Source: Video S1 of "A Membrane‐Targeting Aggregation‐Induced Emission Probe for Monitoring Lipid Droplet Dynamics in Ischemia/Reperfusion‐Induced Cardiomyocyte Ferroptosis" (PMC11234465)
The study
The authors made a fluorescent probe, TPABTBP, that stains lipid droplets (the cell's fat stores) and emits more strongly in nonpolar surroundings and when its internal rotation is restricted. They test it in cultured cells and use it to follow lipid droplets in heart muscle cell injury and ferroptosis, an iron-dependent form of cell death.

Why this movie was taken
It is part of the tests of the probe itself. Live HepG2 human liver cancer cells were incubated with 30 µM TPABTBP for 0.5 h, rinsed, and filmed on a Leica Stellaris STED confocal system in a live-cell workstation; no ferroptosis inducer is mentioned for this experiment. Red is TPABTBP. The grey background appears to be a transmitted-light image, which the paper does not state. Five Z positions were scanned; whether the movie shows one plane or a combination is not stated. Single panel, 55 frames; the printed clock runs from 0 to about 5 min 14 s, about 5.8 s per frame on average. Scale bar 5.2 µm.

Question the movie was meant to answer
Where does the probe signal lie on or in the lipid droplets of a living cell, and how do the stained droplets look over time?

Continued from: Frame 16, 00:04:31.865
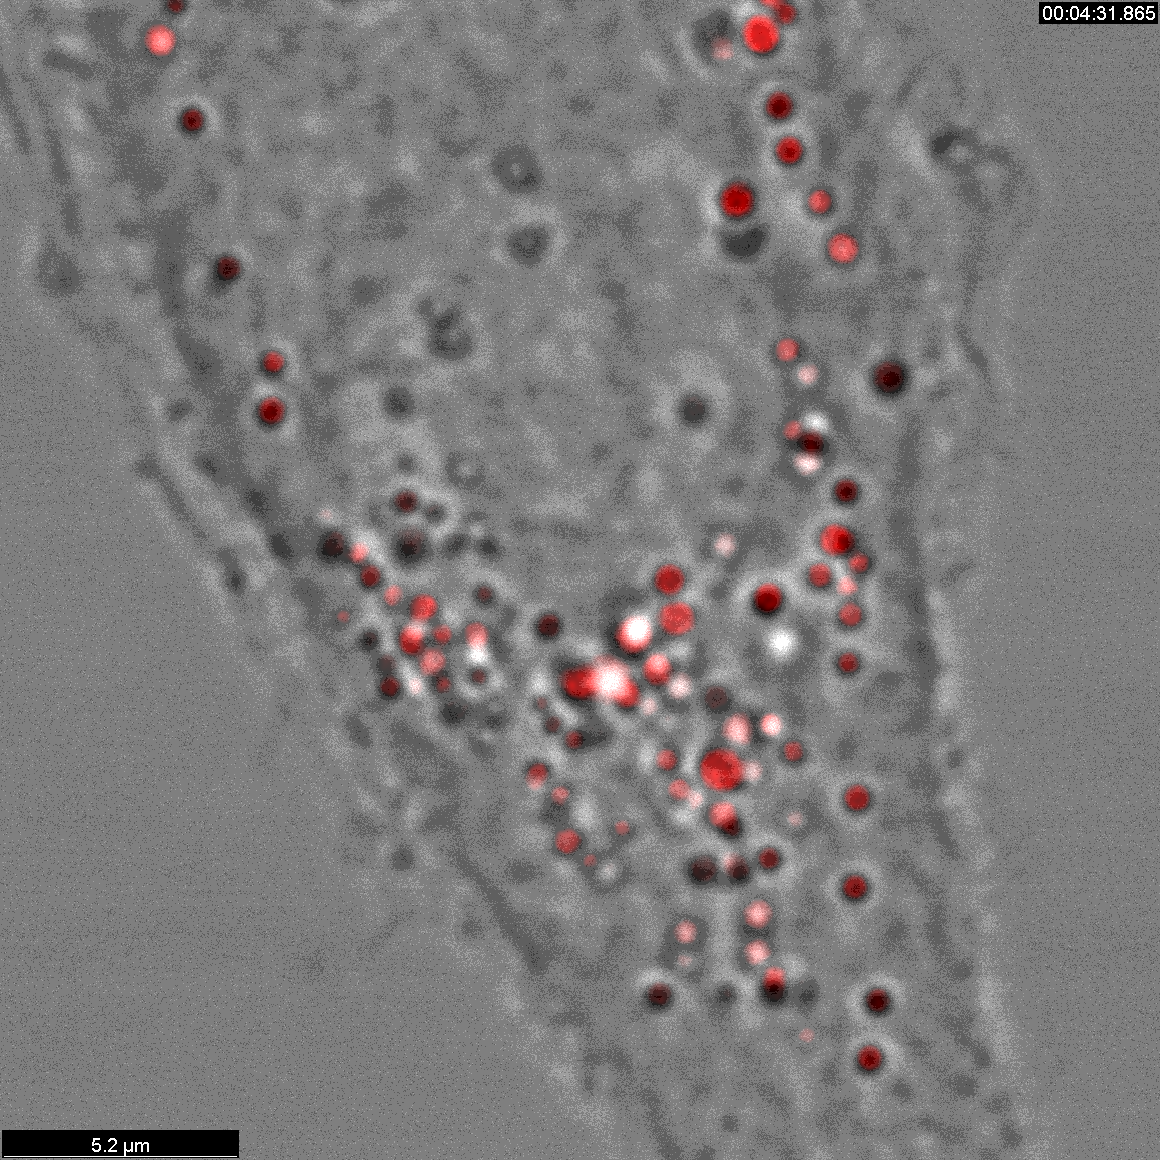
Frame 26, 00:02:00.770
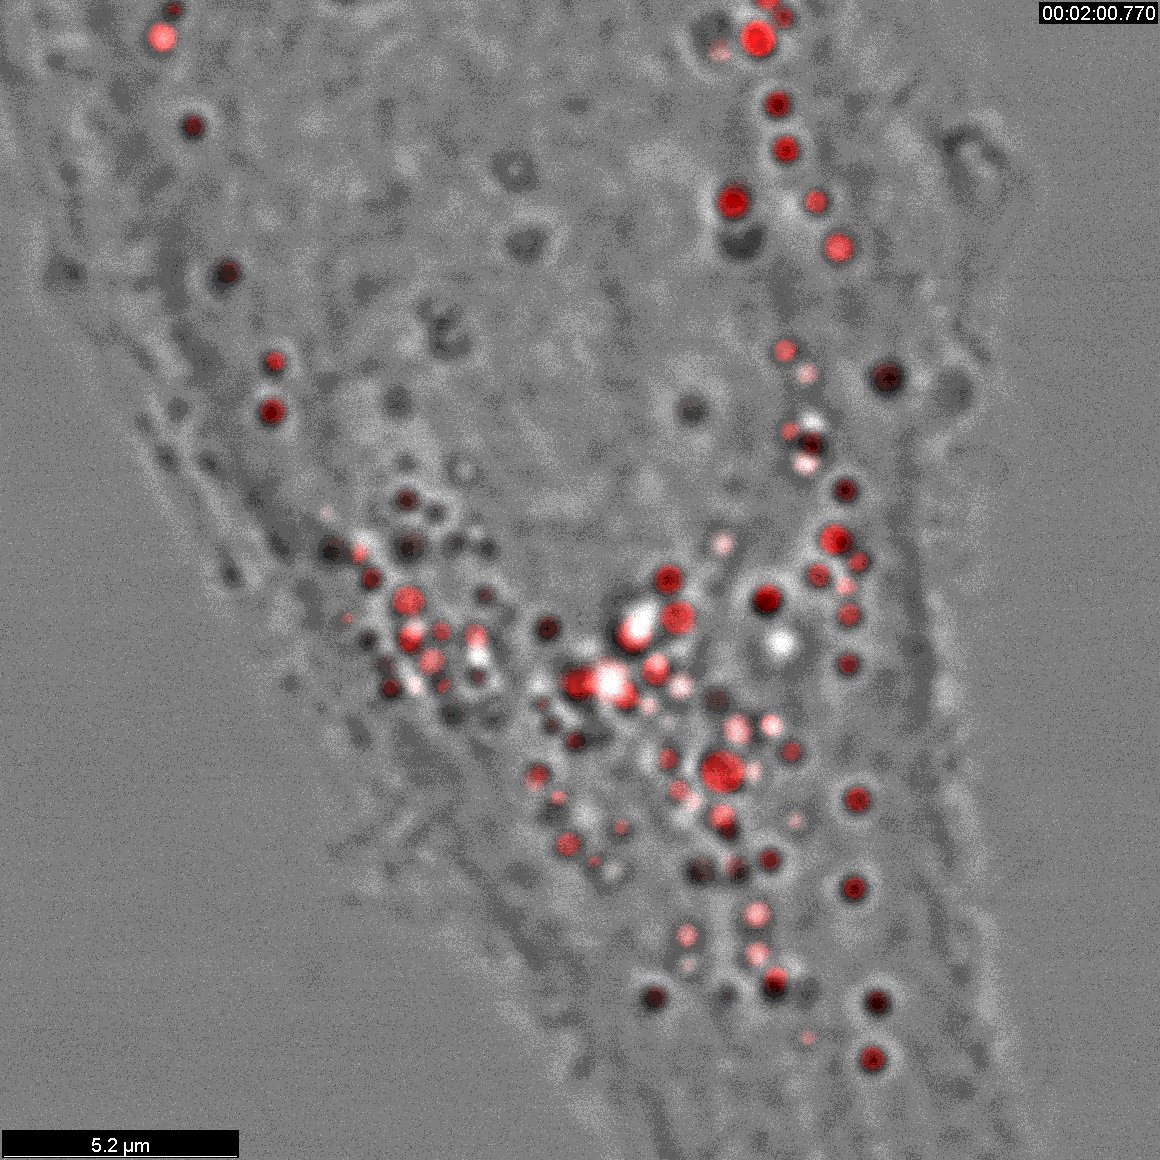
The cell keeps consolidating its fat while its margin begins to bulge. The printed stamp steps back here, but the depth cycle and the slow rearrangements run on without a break, so I read this frame as about one minute after the last note; the stamps appear to be attached to the wrong frames. At a matching depth, most droplets keep their TPABTBP brightness and their position within about 0.1 µm, with no visible net turnover.

In the cluster on the opposite flank, two small neighbouring droplets draw together and become one disc about 0.7 µm wide. It stays single through the following depth cycle, so fusion fits best. In the central cluster, the bright upper droplet, compact a minute ago, now looks like a drawn-out pair, with a stained body emerging below the refractile one. They probably lay over each other in depth and are sliding apart.

Beside the droplet at the cell margin, a rounded, unstained body appears where at most a faint dark patch lay before. It is about 0.7 µm wide when first clear and about 0.9–1 µm now, and could be a young bleb, a vesicle or a membrane fold at the cell edge.

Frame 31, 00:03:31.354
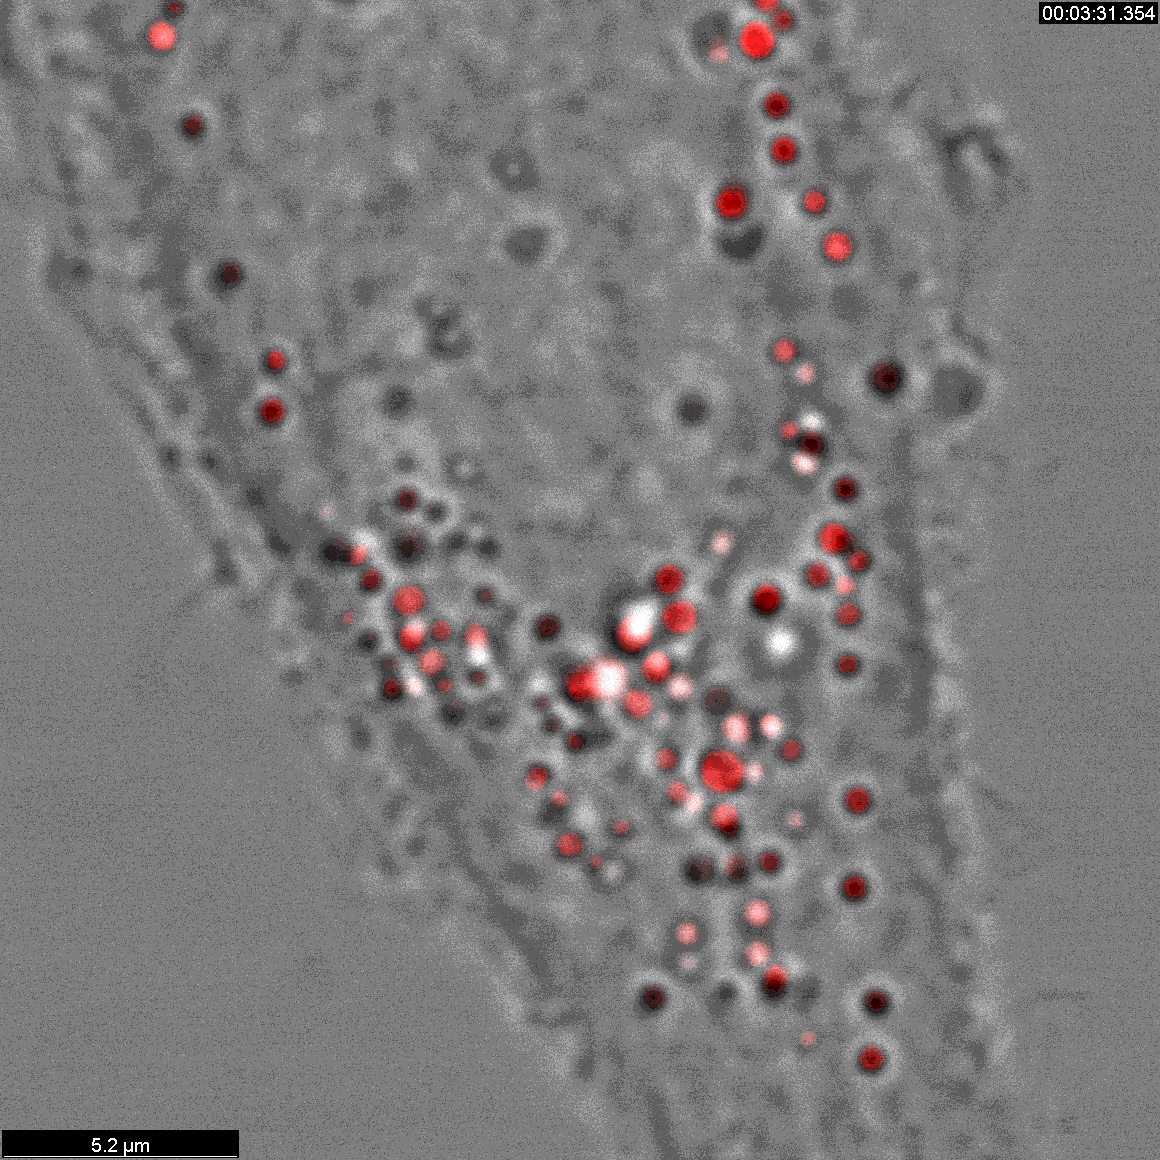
The fat store stays stable through this interval, about 30 seconds at the movie's average frame rate, but one droplet works loose from the central cluster. It starts tucked against the lower side of the brightest mass, from which it was already distinguishable; within two frames it becomes a separate disc, about 0.65 µm wide and shifted roughly 0.3 µm, and it remains so back at a matching depth. Its contact with the mass was therefore adhesion or overlap between intact monolayers, and says nothing against the fusion that formed the mass itself. A tiny stained droplet just beyond it disappears as it arrives, after the two briefly look joined, so it probably absorbed this neighbour; cytoskeletal jostling or that merger could have pulled it free.

Nearly all other droplets keep their place, within about 0.06 µm, and their size and TPABTBP brightness, so anchoring still dominates, with no visible net lipolysis, growth or lasting probe loss.

The unstained rounded body beside the marginal droplet widens from about 0.9 to 1.3 µm. Steady growth at the edge suits an enlarging bleb or vesicle better than a fixed fold, and its lack of TPABTBP argues against a lipid droplet.

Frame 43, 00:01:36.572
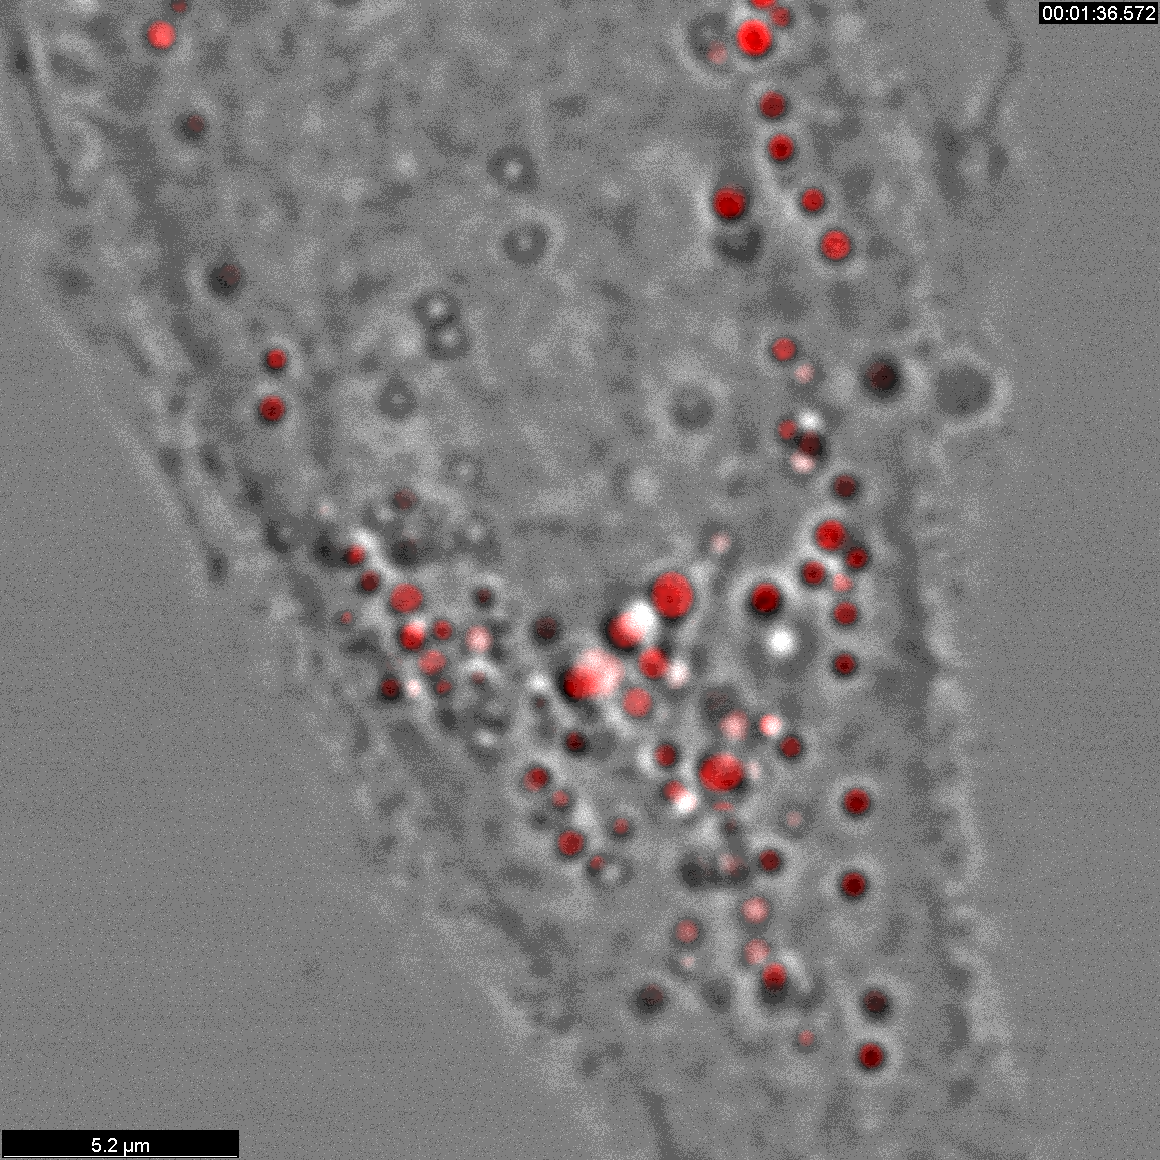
Two lipid droplets at the upper edge of the central cluster fuse, giving the clearest case so far. They are pressed together in the frame stamped 0:24, and in the next, stamped 0:42, a single round, TPABTBP-filled disc lies between their former positions. It stays single through the following depths up to this frame, including depths where two were plain one cycle earlier, so focus cannot explain it. Droplets of roughly 0.67 and 0.77 µm should make one of about 0.9 µm, close to its measured width of 0.9–0.95 µm. The loss of both outlines within one frame suggests coalescence: a pore opens between the monolayers and surface tension drives the cores together, whereas slow lipid transfer would shrink one droplet gradually.

At nearly the same moment, a stained droplet and the pale one against it in the opposite cluster pass through an elongated shape and round into one disc, a second merger.

Just below the largest droplet, a neighbour about 0.65 µm wide, plain in the previous frame, is reduced here to a thin sliver, as if it vanished while this image was being scanned; displacement or fusion could do that. Most other droplets stay anchored and stained, and the unstained body at the margin persists.

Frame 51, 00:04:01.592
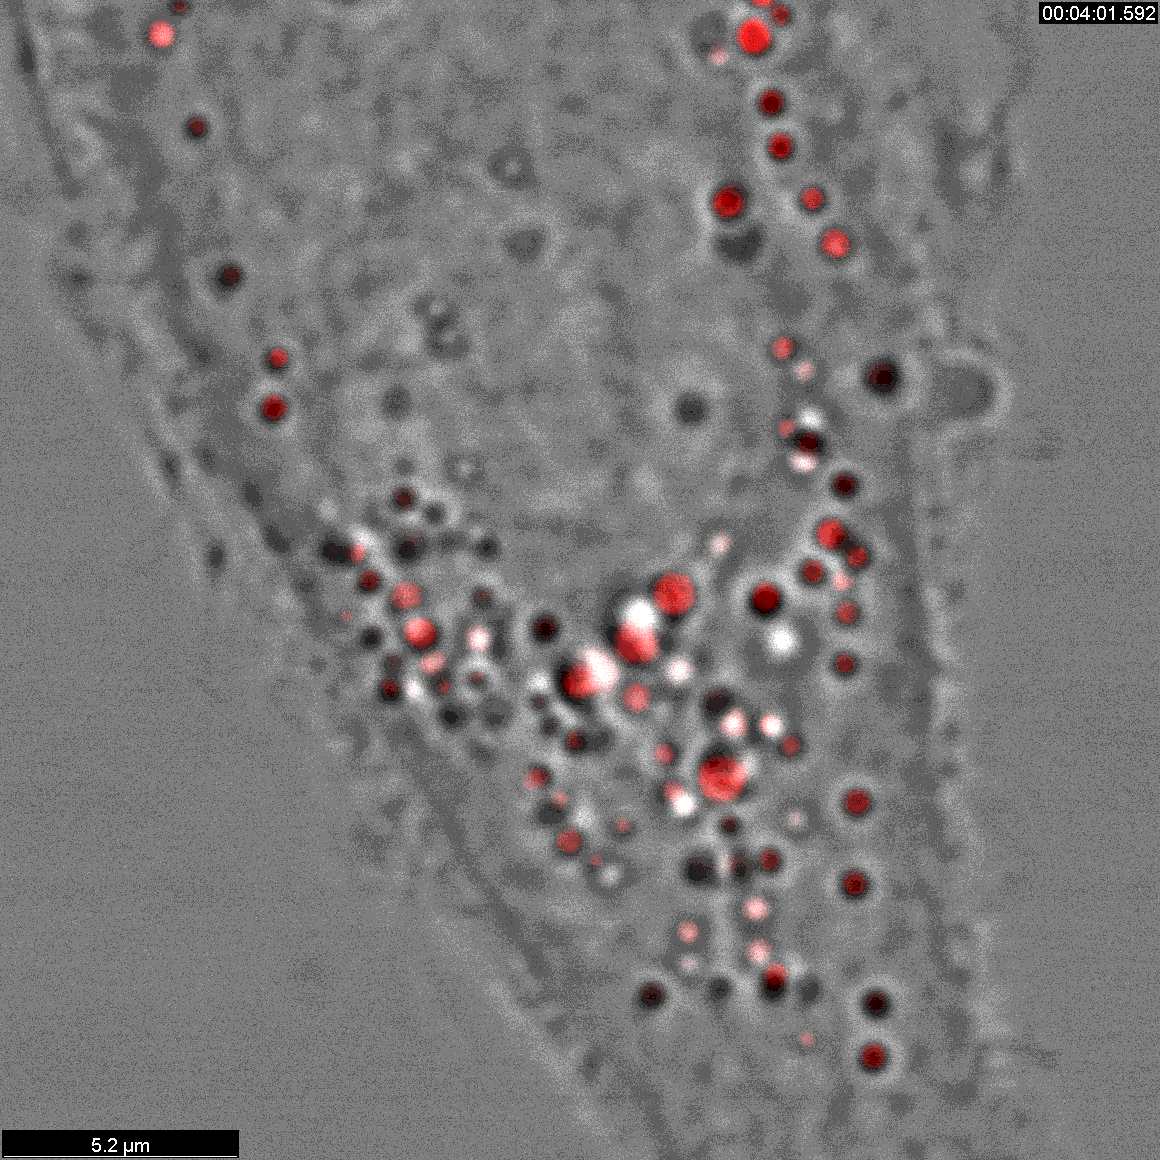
Lipid droplets keep coalescing into fewer, larger ones. The largest droplet absorbs its vanished lower neighbour: one frame later it is wider and displaced toward the neighbour's place, and it settles at about 1.05 µm, just what droplets of roughly 0.97 and 0.63 µm should make, so I now favour fusion over displacement.

Below the fused upper droplet, two stained droplets (about 0.75 and 0.65 µm) press together in the frame stamped 3:25. From the next frame (3:43) one round mass, about 0.95 µm wide, replaces them. It lies near their volume-weighted centre, and at the matching depth (stamp 2:31) they were still separate, so fusion fits better than stacking. On the opposite flank, another pair of about 0.6 and 0.4 µm deforms at stamp 3:07 and is one disc of about 0.7 µm in the next frame.

Surface tension probably drives the rounding once monolayers join; what destabilises them is unknown, but light on the stained droplets is a candidate, since droplet fusion was seen in laser-bleached areas with other probes (PMC11672300). Merging redistributes fat without requiring new synthesis, and most other droplets stay anchored and stained.

The unstained body at the margin broadens and looks continuous with the edge, so a bleb or protrusion now seems likelier than a vesicle.

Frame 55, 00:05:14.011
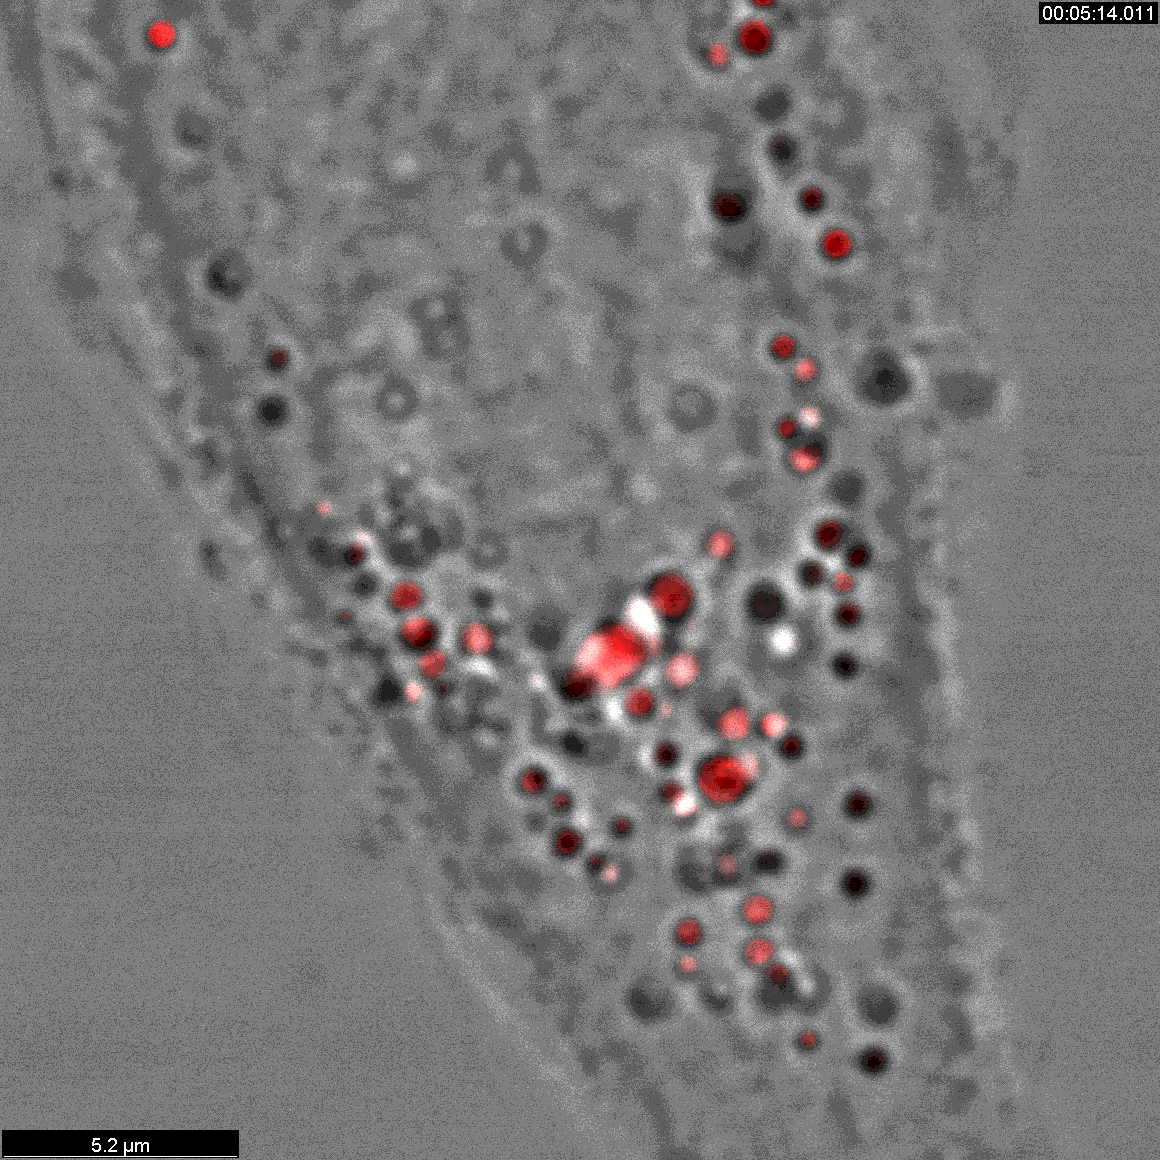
Two large lipid droplet bodies in the central cluster now join into one mass, probably as a fusion caught before it rounds up. They stay about 1 µm apart through 4:55; by 5:14 the upper one, itself the fusion candidate from my last note, has been drawn toward its neighbour, and TPABTBP runs continuously through an elongated body about 1.6 µm long and 1 µm wide. A bright refractile body above it also stretches along the same axis, while nearby droplets hardly move, so this is local displacement rather than cell drift. Freely coalescing droplets usually round quickly, so the elongated shape could mean a constrained merger or two intact droplets pressed together, and no later frame tests this.

Elsewhere, dark droplets along both flanks gradually dim as pale ones fill in, matching the earlier depth changes rather than lipid loss. TPABTBP still fills discs without a clear rim, favouring the core, and lets individual droplets be followed as they rearrange.

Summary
This liver cell holds its fat in dozens of lipid droplets. Most stay anchored, within about 0.15 µm over a minute, while touching neighbours merge into fewer, larger stores. Brightening and fading follow a five-frame cycle, repeated eleven times, so they reflect the five depths shown in turn. Play order is acquisition order, because each depth changes progressively through it. The printed stamps are attached to the wrong frames: put in order, they are about 6 s apart with a slightly longer pause after every fifth. Frames are therefore about 6 s apart, depth cycles about 30 s, and the movie about 5.5 min.

Matched depths support merging throughout (stamps name frames in play order). By 1:30 four small droplets in the lower string are two and a marginal pair is one. By 4:31 a central pair, and two touching droplets on the nearby flank, are single. By 2:00 a pair on the opposite flank is a 0.7 µm disc. By 1:36 two upper central droplets are one, about 0.9 µm. By 4:01 the largest droplet has absorbed its lower neighbour, reaching about 1.05 µm, and two more pairs have merged. In the best-measured cases the product's size matches the combined volumes. Lipolysis and lipid synthesis are not visible.

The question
The movie answers partly. TPABTBP fills droplets as discs, clearest in the largest droplet at 0:00 and 4:31 and in the fused upper droplet at 1:36. This favours the neutral-lipid core, but blur could hide a thin surface layer, apparent rims on the brightest refractile droplets come from overlay saturation, and no membrane marker separates core from monolayer. The cytoplasm looks unstained, but low signal appears cut off in the display, so this does not measure selectivity.

Over time, stained droplets stay round, mostly anchored and individually traceable, and merged ones stay stained (4:31, 1:36, 4:01). Signal in a well-stained flank droplet returns to similar strength in each cycle, falling slightly only in the last, so bleaching is slight there. The isolated droplet beside the nucleus-like region weakens more, through depth drift or bleaching. Single-plane display makes apparent loss or gain of staining unreliable evidence of lipid change.

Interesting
1. About ten mergers occur within roughly five minutes, several completed between consecutive frames, which suits coalescence better than slow lipid transfer. Unstable phospholipid monolayers could cause this, perhaps through probe or light stress: fusion of droplets in laser-bleached areas was reported with other probes (PMC11672300). I am confident of most fusions but not of the cause. Compare lower doses of probe and light with unstained cells in transmitted light, and add a perilipin or CIDE-protein marker.

2. The central mass at 5:14, the last frame, is elongated, about 1.6 by 1 µm, instead of round. It could be a fusion caught before rounding, a constrained fusion, or two intact droplets pressed together; confidence is low. Longer, faster volume imaging with a monolayer marker would show whether it rounds, and photobleaching one end would test whether the core is continuous.

3. A rounded, unstained body at the cell margin is at most a faint patch at 4:31, is about 0.9 µm wide at 2:00 and grows to about 1.6 µm at 4:01, persisting to the end. It could be a bleb signalling stress or ordinary edge activity, and it grows while droplets merge, though nothing here links the two. I am moderately confident it is not a lipid droplet. A membrane dye, an actin reporter and a viability dye, with unstained controls, would test this.

